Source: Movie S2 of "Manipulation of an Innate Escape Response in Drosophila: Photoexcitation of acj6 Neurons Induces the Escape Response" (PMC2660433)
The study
The authors put the blue-light-gated cation channel Channelrhodopsin-2 (ChR2), fused to YFP, into chosen Drosophila muscles or neurons with GAL4/UAS, and test how light affects cell activity and behaviour in larvae and adults. ChR2 needs all-trans retinal, supplied in the food.

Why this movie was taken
It is part of testing the tool in larvae. ChR2-YFP is driven in motor neurons by D42-GAL4. The opening title card reads "D42-Gal4; 2xUAS-ChR2, With Supplementary Retinal" (the related figure legend gives three UAS copies). A freely moving third-instar larva is filmed through a Leica MZFLIII fluorescence stereomicroscope, in a round field of view. The methods give blue light of about 0.2 mW/mm2 in short periods of 1-2 s. The larva can look bright yellow; the paper does not say what this colour shows in the movie, but it may mark blue illumination (YFP or other fluorescence). Whether a no-retinal control is included is unknown; look for further title cards. Frame interval, playback speed and scale are not given.

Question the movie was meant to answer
Does the larva's posture or movement change when the blue light is on compared with off, and if so how and how quickly?

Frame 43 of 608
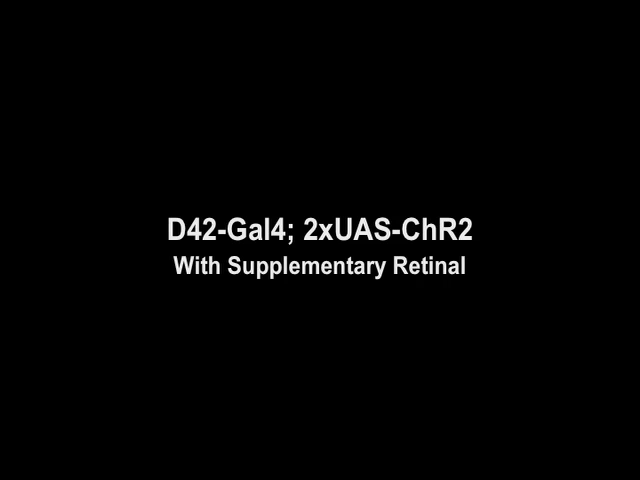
The system is a crawling third-instar Drosophila larva whose motor neurons carry a light-gated switch. In each body segment, motor neurons send axons from the ventral nerve cord to the body-wall muscles and release glutamate onto them. In normal forward crawling, central circuits fire these neurons segment by segment, so a wave of contraction travels from tail to head, and the muscles squeeze against a fluid-filled body that has no rigid skeleton. D42-GAL4 drives ChR2-YFP in the motor neurons, though in other work this line is not perfectly restricted to them. ChR2 needs all-trans retinal as its chromophore; blue light isomerises it, the channel opens within milliseconds, and cations depolarise the membrane. Light should therefore bypass the crawling rhythm and drive many motor neurons together. If they fire strongly, opposing and neighbouring muscles would probably contract at once, shortening and stalling the animal until the light ends; weak depolarisation might do little.

No larva is visible yet, so its posture and movement are unknown. The title card establishes only its prepared state: two UAS-ChR2 copies (the related legend says three) and retinal in the food, so the neurons should hold working channels.

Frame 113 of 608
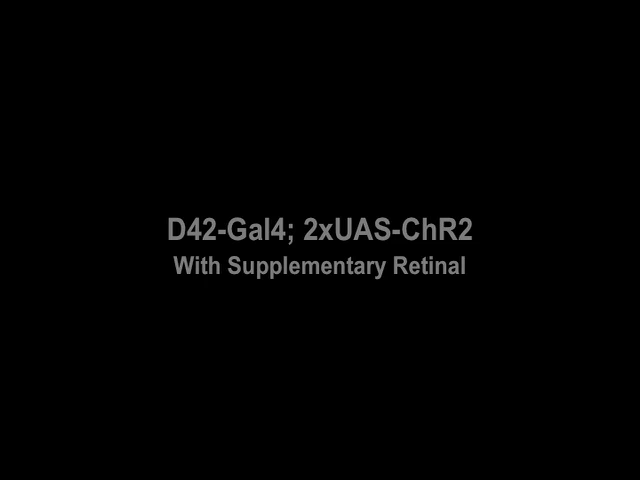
The larva has not yet appeared, so this interval says nothing about its motor neurons, muscles or crawling; the genotype card is only fading out, and that dimming is an edit, not a change in illumination or in ChR2-YFP. The prepared state is unchanged: a retinal-fed animal whose D42-GAL4 neurons should carry working channels.

What will matter first is the larva's behaviour before any blue light, because its own crawling rhythm is the baseline for judging a response. If ChR2 drives the motor neurons strongly, a change in posture should begin almost as soon as light arrives, since channel opening and neuromuscular transmission take only milliseconds, and it should ease soon after light ends. A slower turn or pause could instead come from the larva's own light-sensing neurons, which in other work make larvae avoid blue light without any ChR2.

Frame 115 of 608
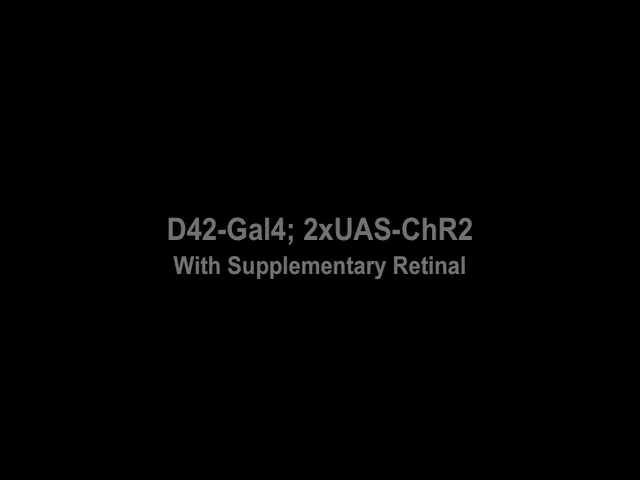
The larva is still out of view, so these two frames add nothing about its motor neurons, muscles or crawling; only the genotype card continues its edited fade. The animal's starting state therefore rests on the card alone: retinal-fed, with ChR2 driven by D42-GAL4.

The retinal supplement deserves weight here. Flies make their own visual pigments mainly with a different chromophore, 3-hydroxyretinal, and in other work larvae raised without added all-trans retinal respond poorly or not at all through ChR2. Feeding it probably lets retinal reach the motor neurons and bind the channel protein, turning an inert protein into a light-gated one. This also makes an unfed sibling the most useful comparison: its own photoreceptors would still sense blue light, but its motor neurons should scarcely be driven. No such control has appeared so far.

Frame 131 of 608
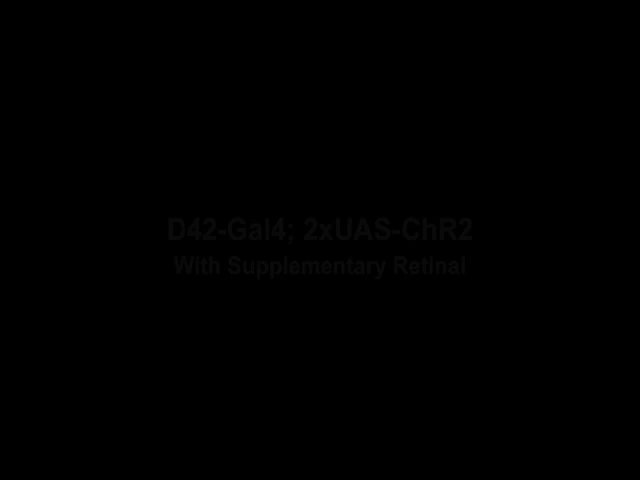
The larva's motor neurons and muscles are still unseen: the genotype card has now faded almost to black with no animal behind it, so this interval shows nothing about crawling or any response to light.

The two UAS copies on the card bear on how strong a response to expect. Each ChR2 channel passes only a tiny current, so a motor neuron probably needs many of them in its membrane to reach firing threshold, and extra transgene copies are a common way to raise that number. In other work, ChR2 current also peaks at light onset and then sags to a lower plateau as channels desensitise. If this larva responds, the contraction could therefore be strongest at the start of a pulse and partly relax while the light stays on, though even the plateau may keep the neurons firing throughout a 1-2 s pulse.

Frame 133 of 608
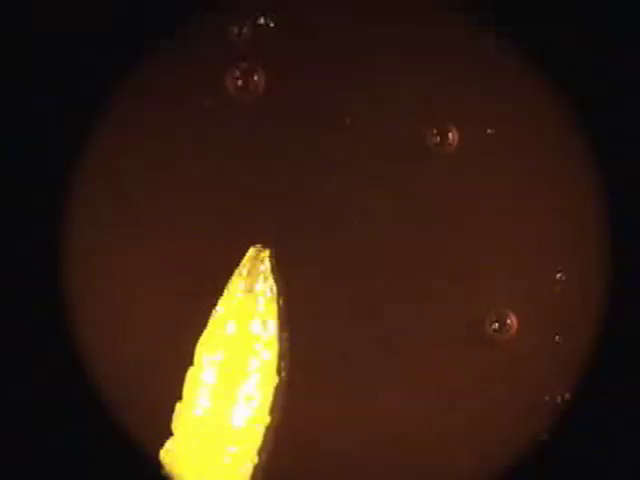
The larva is now in view with its front half drawn out long and slim, so its body-wall muscles do not look locked in a whole-body contraction. The tapered end, with a darker streak that is probably the mouthparts and pharynx, is most likely the head. Behind it the flanks are scalloped where segments fold. In a hydrostatic body, circumferential squeeze and fluid pushed forward extend the head while the longitudinal muscles there relax, a shape typical of the reach phase of crawling. The tail is out of view, so total length cannot be judged.

Only two neighbouring frames follow the cut and the animal barely shifts between them, so crawling cannot be told from a pause. The whole body shines to saturation, far more widely than motor neurons would, so this brightness does not map ChR2-YFP. It could be tissue fluorescence under blue light or reflected light; whether the channels are being driven remains open.

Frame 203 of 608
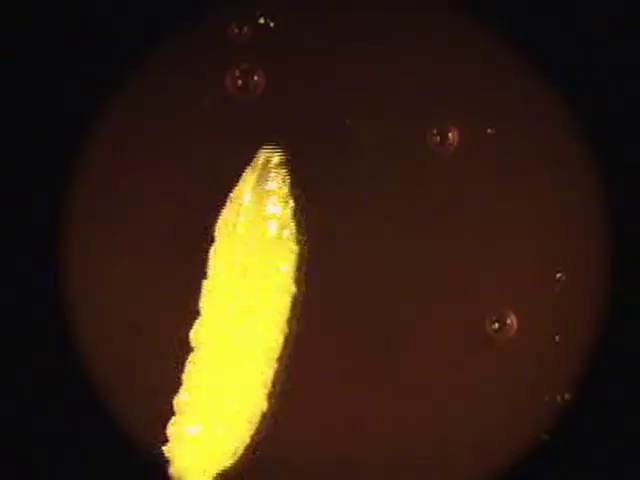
The larva is crawling forward under its own control, which settles the earlier doubt about whether it had paused. Its head reaches and draws back slightly, bends to one side, then swings back into line for a longer reach as the body advances. A second small retraction and a still longer reach follow, carrying the head forward by about a quarter of a body length and most of the trunk into view. These repeated reaches and slight retractions fit successive peristaltic strokes, although the tail is too little visible to follow a whole wave.

The head bend needs longitudinal muscles to shorten more on one side than the other, and the advance needs segments to contract in turn. The motor neurons must therefore still be firing in patterns set by the central circuits, not all together. The body stays equally bright throughout, so that glow cannot by itself be read as effective ChR2 stimulation. Most probably this is the baseline before a blue pulse; light too weak to override crawling is possible. Head sweeps are also common in normal exploration, so this one need not be light avoidance.

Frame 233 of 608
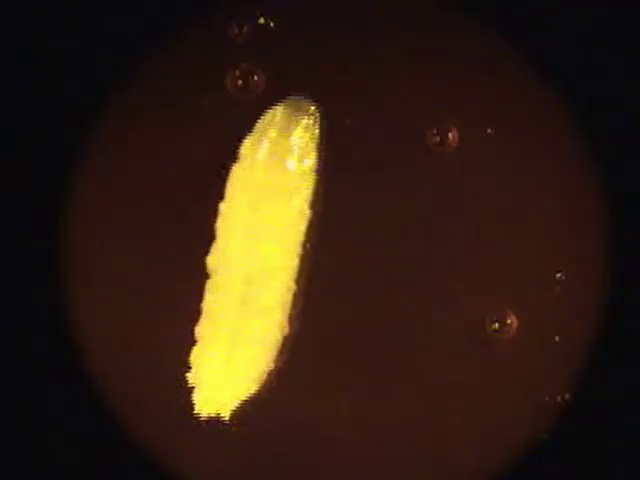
The larva completes a forward reach, holds it, then gathers its body up behind the head. The front first draws out to a narrow tip, where the mouth hooks probably grip the substrate. The tip then stays put while the trunk barely moves. Next, the tail advances and the front segments become broad and blunt against the still stationary tip, before the tip itself moves on. With both ends now in view, the animal can be seen to shorten slightly, by less than a tenth.

This order fits a crawling stroke: the mouth hooks anchor, longitudinal muscles shorten the segments behind them, and incompressible body fluid makes those segments bulge. The motor circuits are therefore probably still patterning the muscles. Strong ChR2 drive should instead shorten and stall the whole larva. The late bluntness could be the start of such a contraction, but both ends are still advancing; prompt re-extension would confirm an ordinary stroke.

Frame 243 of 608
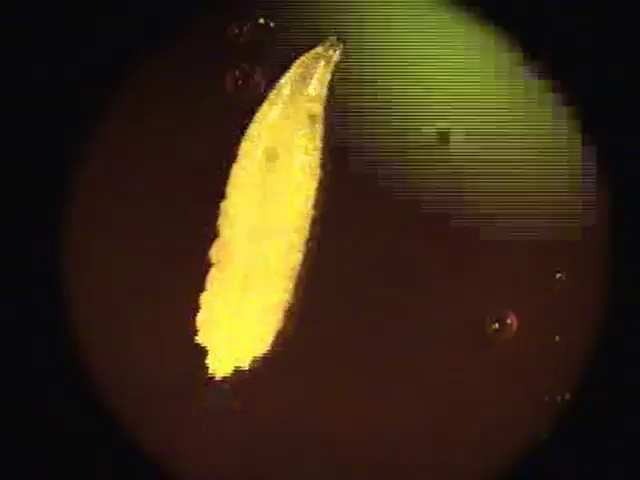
The larva re-extends promptly, which confirms that the late bluntness was part of an ordinary crawling stroke and not the start of a ChR2-driven contraction. Its front segments lengthen quickly from a broad dome into a slim, slightly bent tip while the tail continues forward, and the body regains roughly the length it had lost. Longitudinal muscles near the head have probably relaxed as fluid pushed from behind extends them, so the central circuits are still timing the motor neurons segment by segment.

Only in the last frame does a new patch of light reach the substrate beside the head. Its confinement to alternate video lines suggests illumination switching on within one frame, probably the start of the blue pulse. If so, the earlier crawling was the unstimulated baseline, and the body's steady glow did not report ChR2 activation. The larva is still extended, with no shortening yet; the patch barely reaches it, so a response can only be judged from here on.

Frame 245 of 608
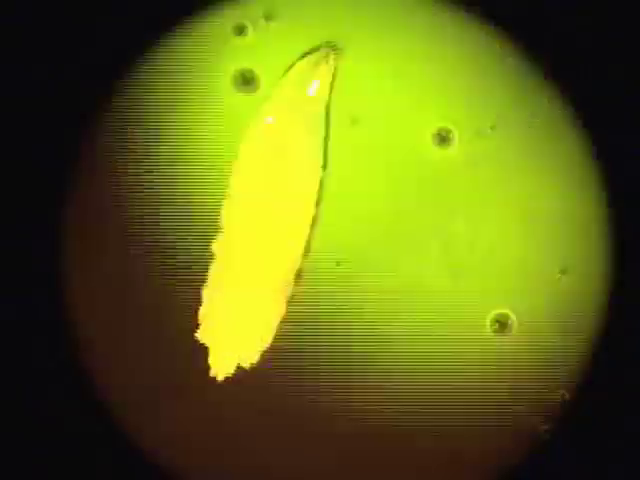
Blue illumination is now sweeping over the larva from the head end, so its ChR2-bearing motor neurons are probably just beginning to be driven, but the muscles show no clear response yet. The lit area covers the substrate around the head and much of the trunk, while the region by the tail is still dark. The light's edge is moving across the animal, so the onset is spread over several frames and not the single-frame switch I suggested earlier.

In third-instar larvae the ventral nerve cord lies in the front part of the body, so motor neuron cell bodies serving even tail segments are probably lit already. The head tip has drawn back by only about one or two percent of body length, and the tail is nearly still. That could be the first trace of contraction or part of crawling. Muscle force builds over tens of milliseconds, so this lack of shortening does not argue against effective ChR2 drive. The added glow spans body and substrate alike, so it does not report ChR2-YFP.

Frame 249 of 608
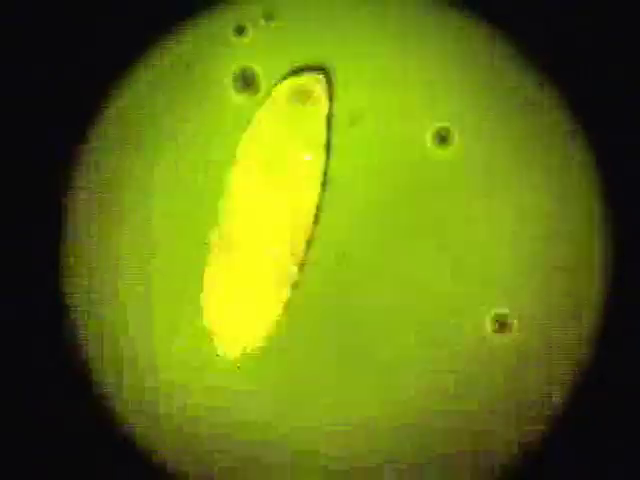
The larva is now contracting along its whole length, the first clear response to blue light. Within four frames of the light spreading over it, the head draws backward while the tail moves forward, and the body loses roughly a sixth of its length. The loss is almost even from start to end of this interval, so the contraction has not yet run its course. The head changes from a slim point to a blunt dome as its tip pulls in, so the slight retraction noted earlier was probably the start of this.

In the earlier crawling stroke, the head tip held still while the tail caught up. Both ends pulling inward at once instead suggests that longitudinal muscles in many segments are shortening together, as expected if ChR2 depolarises many motor neurons simultaneously and overrides the crawling wave. Fluid trapped in the body probably helps round the front. A startle withdrawal triggered by the larva's own light sensors remains possible; a contraction held through the pulse and released at light-off would favour ChR2.

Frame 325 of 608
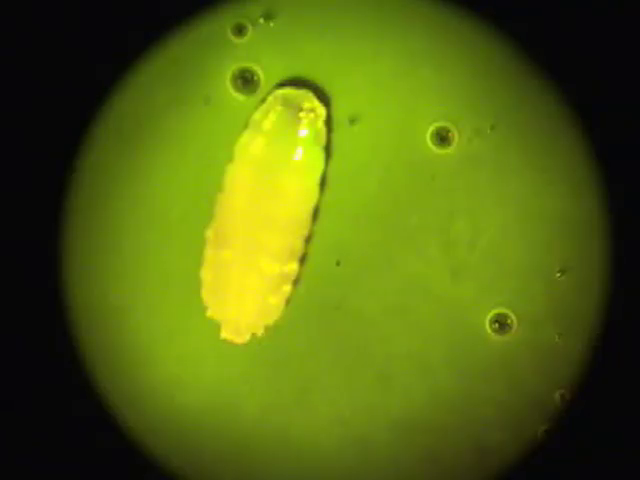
The larva's body-wall muscles complete the contraction and hold it, so crawling has stopped while the blue light stays on. Head and tail go on drawing inward, quickly for a few more frames and then only by a slow creep of about 3% of the original length, leaving the body about a quarter shorter than before the light. Most of this loss came within about ten frames of the light's arrival. The head stays blunt and tucked in, folds crowd the flanks, and no wave, head sweep or re-extension appears.

This rigid, straight posture suggests that longitudinal muscles on both sides stay active together, probably because ChR2 keeps the motor neurons depolarised and masks the central rhythm. I raised the possibility of partial relaxation as channels desensitise, but none is visible; the plateau current is probably enough to sustain firing. In other work, third-instar larvae with a ChR2 variant in motor neurons also shortened quickly, then more slowly, to about three quarters of their length in blue light [PMC4971487]. A brief startle withdrawal now fits less well, though light-induced freezing remains possible. Release at light-off is still the key test.

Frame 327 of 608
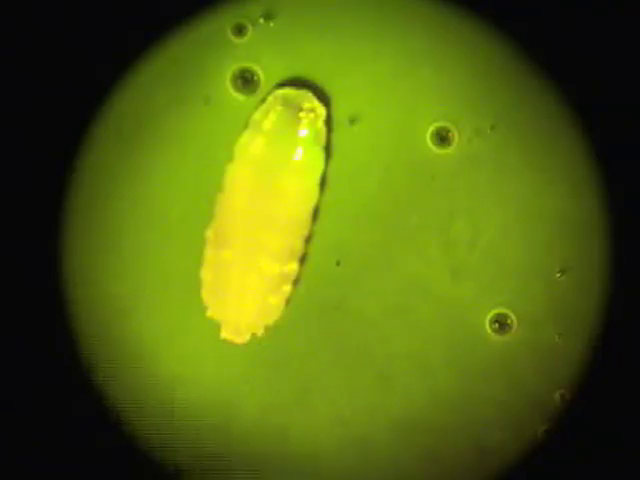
The larva is still held in its full contraction, with head tucked, flanks folded and neither end moving, so its motor neurons are probably still being driven. The blue light, however, seems to be starting to end: alternate video lines darken at the edge of the field beyond the tail, the mirror image of how the pulse began. The body itself is still lit, so this is not yet the release test.

The contraction has lasted through roughly 80 frames of light without visible fatigue or escape. If the dark edge sweeps from tail toward head, the ventral nerve cord in the front half should be among the last parts to lose light. In other work, ChR2 closes within tens of milliseconds of darkness, so motor neuron firing should then stop quickly. Relaxation will probably lag slightly as muscle calcium is cleared, and re-extension may also need the crawling rhythm to resume.

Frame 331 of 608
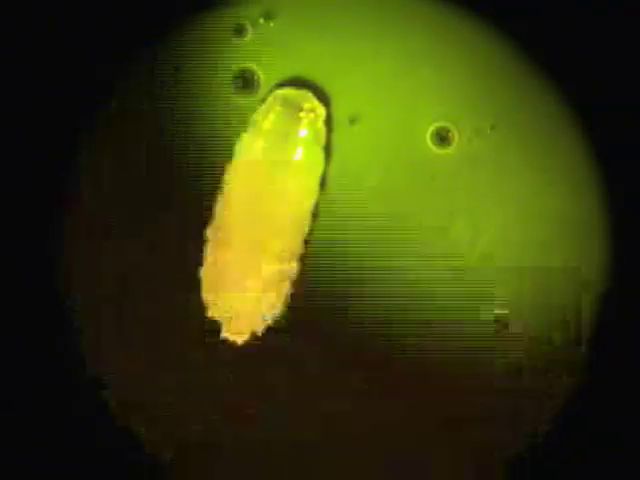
The larva's muscles stay fully contracted as the blue light withdraws, so the release has not begun. Darkness has spread from the tail along one flank and over most of the trunk, as expected from the earlier dark edge, while the head and front segments are still lit. Both ends keep their positions, the head stays tucked and the flanks stay folded.

The tail segments are now out of the blue light yet have not lengthened. Their motor neuron cell bodies lie far forward in the ventral nerve cord, close to the remaining light, so those neurons may still be firing and sending impulses down their long axons to the tail muscles. Slow relaxation could equally explain it, because only four frames have passed and muscle force outlasts the last impulses. The body keeps much of its glow where the substrate has gone dark, which again argues that this glow does not report ChR2 activation.

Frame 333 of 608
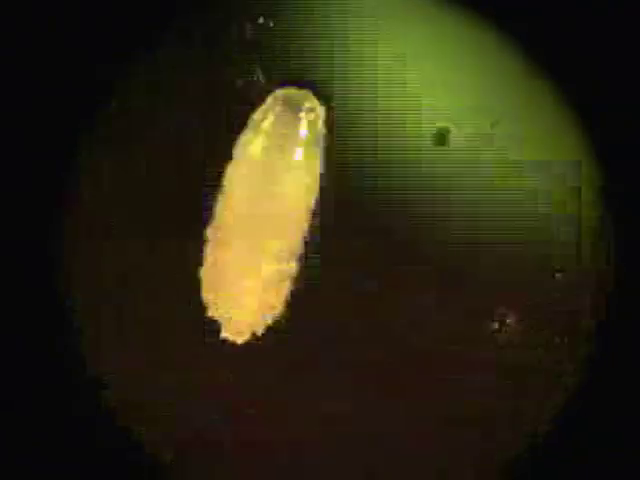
The larva stays fully contracted as the blue light leaves its head and front segments, so its motor neurons are only now losing their drive. The substrate around the whole body is dark, with light remaining only off to one side of the head. The ventral nerve cord in the front half has therefore probably passed into near darkness too, although some scattered light could still reach it. Head tip, tail and folded flanks have not moved.

This starts the real release test. The channels are probably closing, but two frames is too short to expect lengthening: membranes must repolarise, the last transmitter must act, and muscle calcium must be cleared. The unlit body remains bright, so its steady glow most likely comes from other illumination. Prompt re-extension now would tie the posture to the light; a long hold would suggest persistent firing or light-induced freezing.

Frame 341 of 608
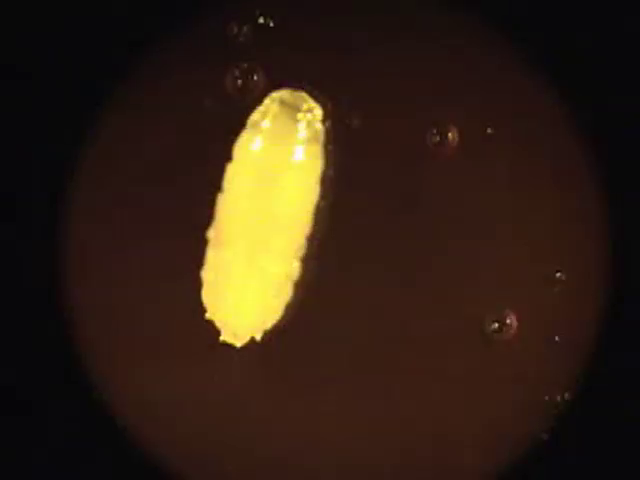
The larva's muscles keep the body short even though the blue light is now fully gone, so the posture is outlasting its stimulus. The substrate is dark throughout well before the end of this interval, yet the head stays blunt and tucked. The tail slips back by only about one percent of body length, too little to count as release.

ChR2 channels should have closed by now, so what persists is probably downstream: lingering motor neuron firing, slow calcium clearance from muscle, or simply no force to re-extend the body. Lengthening a hydrostatic body needs fluid redistribution and probably a new peristaltic wave, not just slack muscles. Release is already slower than onset, when about a sixth of the length was lost within four frames. Light-induced freezing also remains possible.

The body and substrate brighten together after light-off, probably the camera re-adjusting its exposure, not a change in ChR2-YFP.

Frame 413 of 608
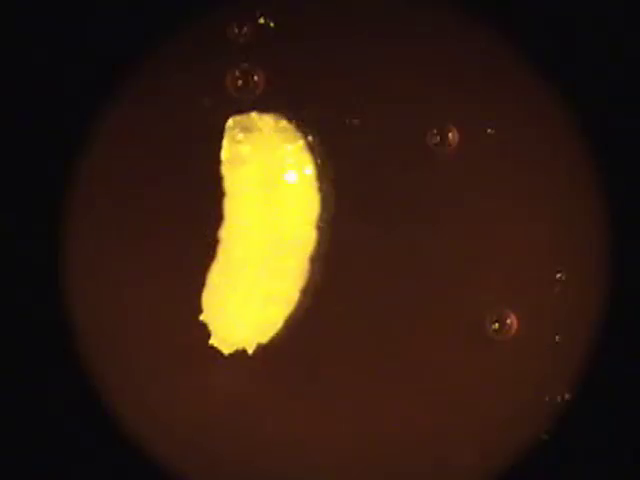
The larva's motor system is regaining side-to-side control before it regains length. In the dark, the symmetrical contraction loosens first: the blunt head narrows a little and its tip shifts to one side, while the tail barely moves. The front then bends further that way. Late in the interval the tip draws back and broadens again, leaving the trunk curved and the body no longer than at light-off.

Such a bend needs longitudinal muscles to shorten more on one flank than on the other. The shared drive to both sides has therefore probably ended, and central circuits are again shaping motor neuron output, perhaps as a head sweep. Uneven relaxation of the two flanks could also contribute.

The slow recovery, over roughly as many frames as the contraction was held, is much longer than ChR2 closure should take. Prompt re-extension has not occurred, and no peristaltic wave is visible; renewed crawling would be the clearest sign of full recovery.

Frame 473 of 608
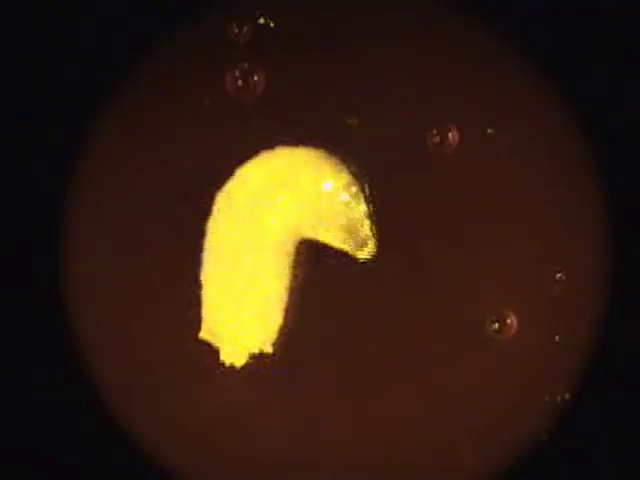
The larva's central circuits have regained strong side-to-side control, and its front is lengthening again. The head first curls a little farther toward the side it already favoured, then straightens, sweeps across the midline and folds sharply the other way, mostly in the last 20 frames. This reversal argues against the uneven relaxation I suggested: motor neurons to one flank must be driving longitudinal muscles while those opposite give way, then swapping roles.

During the final bend, the blunt head becomes a tapered, reaching tip, and the outer flank stretches smooth where folds had crowded it. Along its curved midline, the larva looks clearly longer than at light-off. Fluid is probably being pushed forward into relaxed head segments while the tail stays nearly in place.

The contraction was therefore reversible. A large head sweep suggests reorientation, which in other work often follows aversive stimuli, though exploration looks similar. Forward peristalsis has still not returned.

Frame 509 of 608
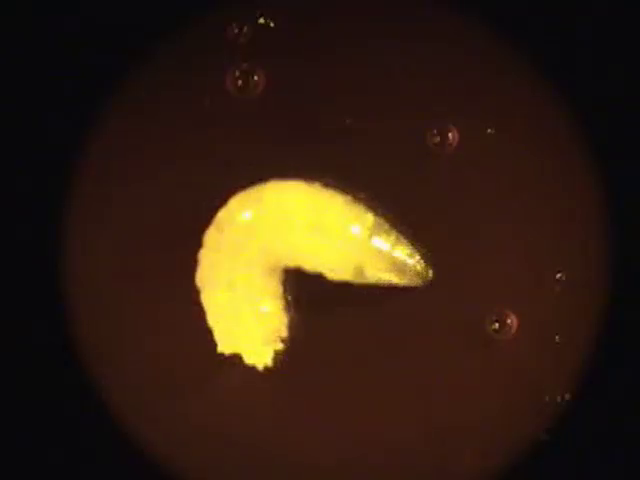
The larva turns its head sweep into a reach along a new heading, so its locomotor circuits appear to be moving from reorientation toward renewed crawling. After a brief pause, the head tip advances fairly steadily and the front segments lengthen into a slim cone. Meanwhile the part behind the bend becomes shorter and folds along its outer flank, and the tail swings toward the side of the turn. The front gains more than the rear gives up, so the larva also regains some overall length, between a twentieth and a tenth along its curved midline.

Longitudinal muscles in the rear are probably contracting and pushing body fluid into relaxed front segments, while muscles on the inner flank hold the bend; some segments may also simply be sliding around the bend from rear to front. This opposite behaviour of front and rear differs from the uniform shortening under blue light, and shows that motor neurons are again being recruited regionally. It fits returning forward peristalsis, though no complete tail-to-head wave can be followed. The new heading could reflect avoidance of the light or ordinary exploration; one turn cannot distinguish them.

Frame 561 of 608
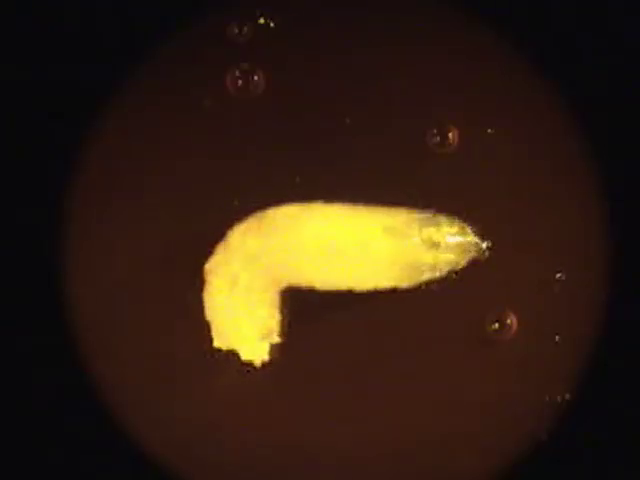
The larva converts its turn into a forward reach and then, probably, the start of a crawling stroke. The head tip advances for most of the interval while swinging partly back from the sharpest bend, so the final heading is less extreme than it first looked. Body bulk moves around the bend: the rear becomes shorter and narrower, the front longer and fuller, and midline length rises only slightly. Longitudinal muscles at the rear are probably still squeezing fluid forward, while those on the inner flank ease.

The tip then stops, and by the end the slim front segments have thickened behind it. The same sequence marked the stroke before the light, when the mouth hooks probably anchored and the segments behind them shortened. This strengthens the case that patterned motor output has returned after ChR2 drive. However, the tail has hardly moved, so recovery of a full tail-to-head wave is still not shown.

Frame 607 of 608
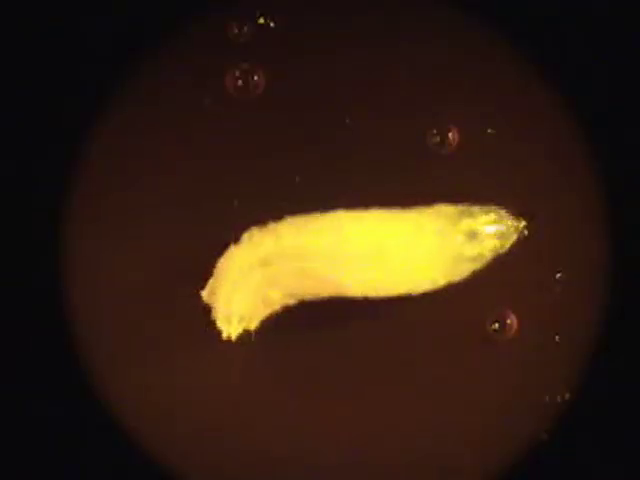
The larva extends its head again and straightens out of its turn, and a wave of contraction probably then runs forward along its body, the best evidence yet that crawling is returning. The front draws into a slim point as the bend opens. The tip then stops, slipping back only slightly, as a fold on the outer flank and the thickest part of the trunk shift headward and the front segments become blunt. This suggests successive segments are squeezing fluid forward behind anchored mouth hooks. The tail mostly swings outward and gains little ground, so a full stroke is still not shown.

Together, the movie supports a rapid, reversible contraction that blocked crawling during light and outlasted it, followed by recovery of bending, reaching and probably peristalsis. ChR2-driven motor neuron firing is the likeliest cause, but one pulse in one larva, with no retinal-free control shown, cannot exclude the animal's own light response.

